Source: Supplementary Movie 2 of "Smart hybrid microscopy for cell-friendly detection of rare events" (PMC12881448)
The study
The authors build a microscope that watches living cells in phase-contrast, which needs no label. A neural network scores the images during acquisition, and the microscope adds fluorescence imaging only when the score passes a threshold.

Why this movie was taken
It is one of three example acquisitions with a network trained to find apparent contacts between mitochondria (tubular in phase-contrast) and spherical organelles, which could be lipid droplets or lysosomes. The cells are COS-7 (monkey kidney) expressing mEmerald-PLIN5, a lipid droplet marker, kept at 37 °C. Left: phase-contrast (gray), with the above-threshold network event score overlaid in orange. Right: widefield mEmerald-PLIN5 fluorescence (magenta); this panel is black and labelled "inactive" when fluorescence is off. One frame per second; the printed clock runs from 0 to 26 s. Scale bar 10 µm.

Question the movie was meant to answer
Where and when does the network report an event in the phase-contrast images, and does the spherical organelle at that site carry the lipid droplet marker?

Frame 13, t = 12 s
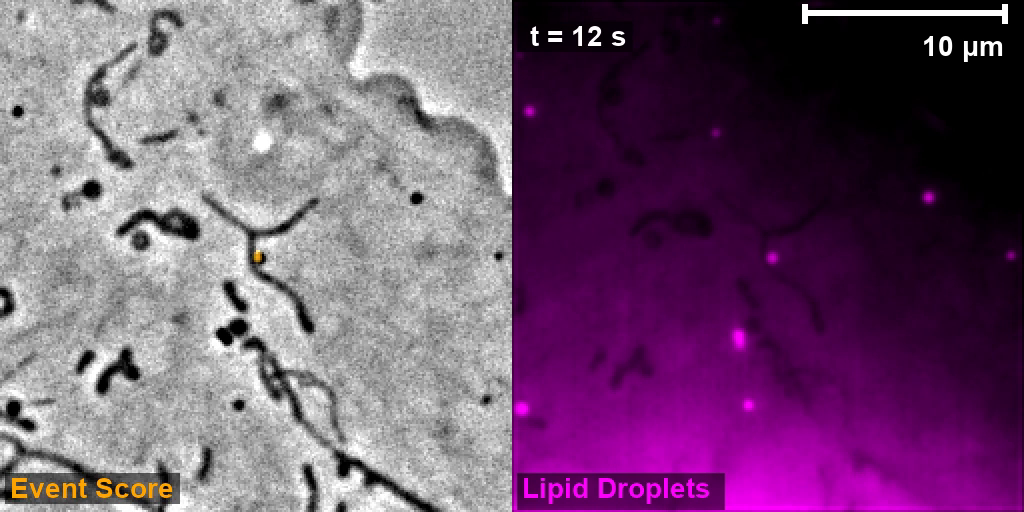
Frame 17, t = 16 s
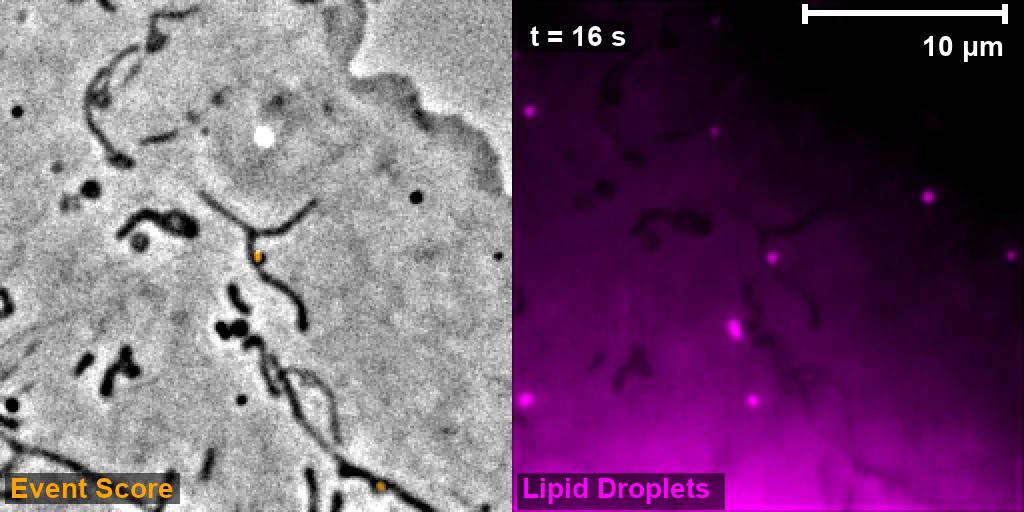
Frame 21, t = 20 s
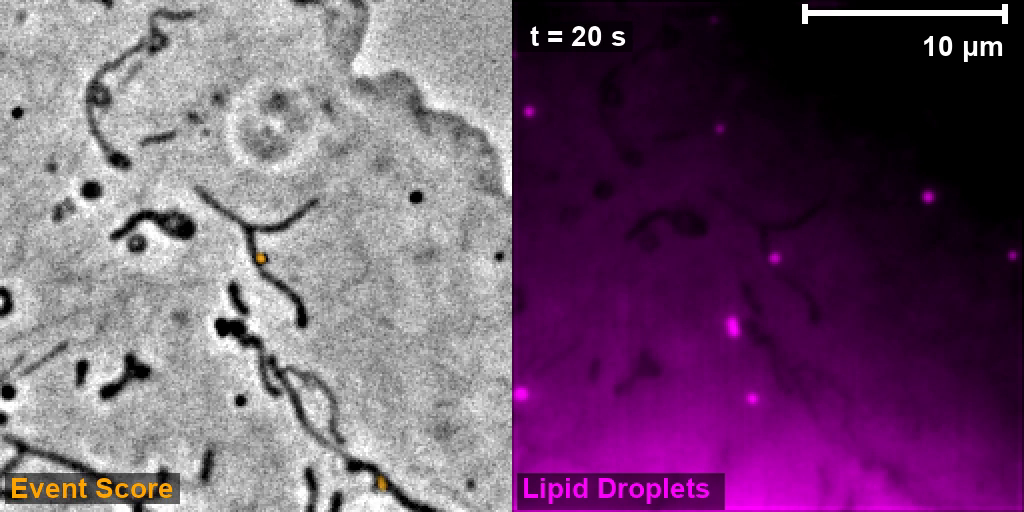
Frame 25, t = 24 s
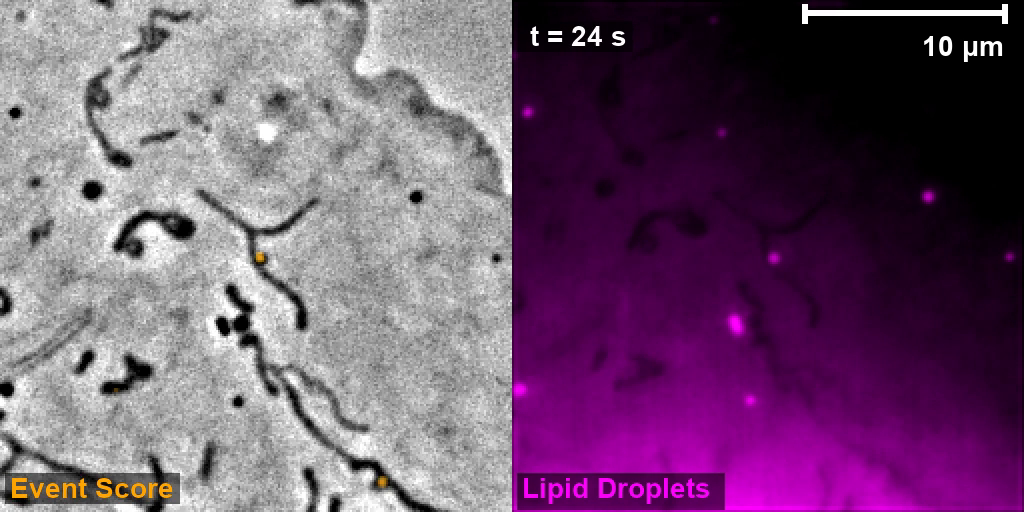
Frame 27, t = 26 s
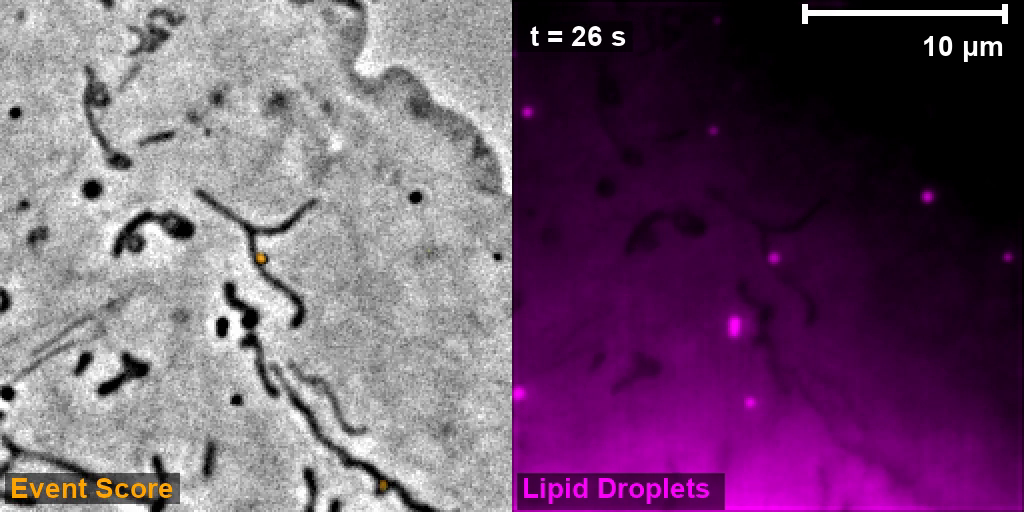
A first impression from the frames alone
Long, straight, very thin fibres appear within a second or two and cast a PLIN5 shadow. Seen: no straight fibre is evident here through 17 s. From about 18 s a faint diagonal line several micrometres long appears in phase. By 21-22 s a thin dark line in the same direction crosses the diffuse PLIN5 signal, and later phase frames show what looks like two near-parallel lines. The notes do not mention it. Established: structures that displace cytosol, such as thin mitochondrial tubules, exclude a soluble pool, and kinesin can pull thin tubules out of mitochondria along microtubules. Inference: one or two very thin mitochondrial tubules may have been pulled out quickly, or an existing tubule moved into focus. A membrane fold, a stress fibre or a retraction fibre is possible. The PLIN5 shadow argues against something lying only outside the cell. If it is a tubule, its straightness suggests tension. The branched mitochondrion beside it folds an arm at 18-19 s, so a shared pull is conceivable.

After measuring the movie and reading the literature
Thin straight tubes grow inside a living cell
In one movie of one living monkey kidney cell, two very thin straight tubes come into view, one growing at about half a micrometre per second and displacing the fluorescent cytosol; they are probably drawn-out mitochondria, but their identity was not tested.

What is untested comes first. This movie has no mitochondrial or ER label, neither line's base is clearly in view, and microtubules and motors were not imaged. Identity and mechanism are therefore inferences from two lines in one cell.

What is seen is solid but differs from the first report. The lines do not switch on at 18 s. An upper line enters from the left edge at about 9-10 s, stalls, and reappears longer at 22-24 s; short stubs had come and gone at 0-3 s and 12 s. A lower line starts beside the edge droplet by 16 s. Its tip advances at a mean 0.54±0.03 µm/s in phase and 0.55±0.03 µm/s in the PLIN5 shadow over 17-22 s, slowing toward the end. Upper-line speed could not be measured. The lower line's shadow (5.6-8.8 units) exceeds all 286 random straight segments (maximum 5.3), but the late shadow at 23-26 s does not stand clear. Image shift is at most 0.1 px per frame. A moving tip in two separately exposed channels makes drift, focus, folds and stress fibres unlikely.

The best explanation is a thin tubule drawn out of a mitochondrion, about 0.65 likely. In 1 of 5 other movies opened, Movie 3, a tubule of similar phase depth visibly grows from a mitochondrion's rounded body. In Movie 6 a thread of similar depth carries TMRE, showing that such faint threads can be mitochondrial, although that one glides.

Several measurements weaken this. Movie 3's tubule grows at only 0.19 µm/s. The ratio of PLIN5 dip to phase dip overlaps thin mitochondria for the upper line (0.07-0.14), but for the lower line (0.111-0.167) it is at or above theirs (0.077-0.098), in the direction expected of a less dense tubule such as ER. The ratio varies widely between cells and cannot settle identity. ER is the main rival, about 0.22. The suggested shared pull with the branched mitochondrion is not supported, because growth began before that organelle's 18-19 s fold.

The nearest paper opened, PMC7478960, describes KIF5B-driven thin tubules that rapidly extend and retract from COS-7 mitochondria; PMC10998583 describes force-drawn mitochondrial tails in the same cells. What is left is a label-free view with a cytosol shadow. The source paper's figure of this movie is cropped away from the lines, and the other main figures, Supplementary Fig. 6 and keyword searches of text and supplements show nothing on them. This is most likely ordinary, known behaviour. Imaging with a mitochondrial outer-membrane label plus an ER marker would decide it.

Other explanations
ER tubule, about 0.22: fast straight extension fits, and the lower line's higher dip ratio leans this way. Against: as dark in phase as mitochondrial tubules in Movies 3 and 6. Missing test: a labelled ER reference; how dark ER looks in this setup is unmeasured.
Endosomal or lysosomal tubule, about 0.08: fast straight growth fits. Against: nothing specific; the nearby sphere is PLIN5-positive, but the tubule is not shown to arise from it.
Stress fibre, fold or retraction fibre, about 0.03: against are the advancing tip, stubs and displaced PLIN5.
Focus change, drift or compression, about 0.02: shift at most 0.1 px per frame and two channels agree.
Within the mitochondrial reading, gliding of an existing thin mitochondrion is not excluded, especially for the upper line; Movie 6 shows such gliding.
Shared pull with the branched mitochondrion: not supported. The lower line began by 16 s, before the 18-19 s fold; the organelle also folded at 7-9 s before either line was clear; no connection is seen.

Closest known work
PMC7478960 (opened; nearest): mitochondrial dynamic tubulation in COS-7, thin tubules 80-350 nm rapidly extending and retracting, driven by KIF5B along microtubules. Same: cell type, thin tubules, extension. Differs: labelled mitochondria, super-resolution, parent in view. Left as new: only a label-free view with a cytosol-exclusion shadow, if the identity is right.
PMC10998583 (opened): force-driven thin tails from COS-7 mitochondria that break or retract. Same: body-and-tail form as in Movie 3. Differs: labelled, about fission.
PMC7090928 (abstract only): ER tubules extended by motors or microtubule tips; basis of the ER rival.
PMC12914761 (abstract only): label-free apodized phase contrast of organelles.

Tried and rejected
Sudden appearance at 18 s: rejected. Near-uniform growth: withdrawn, it slows. PLIN5 contiguous-threshold tracker failed on gaps; replaced by a step fit. Hessian tip list crashed, dropped. Dip ratio as organelle identifier: tested further and found not decisive, leaning away from mitochondria for the lower line. Movie 3 speed as a match: came out slower. MitoTracker Movie 8: only one fluorescence frame viewed and it was inactive, so unused. Retraction speed not measured.

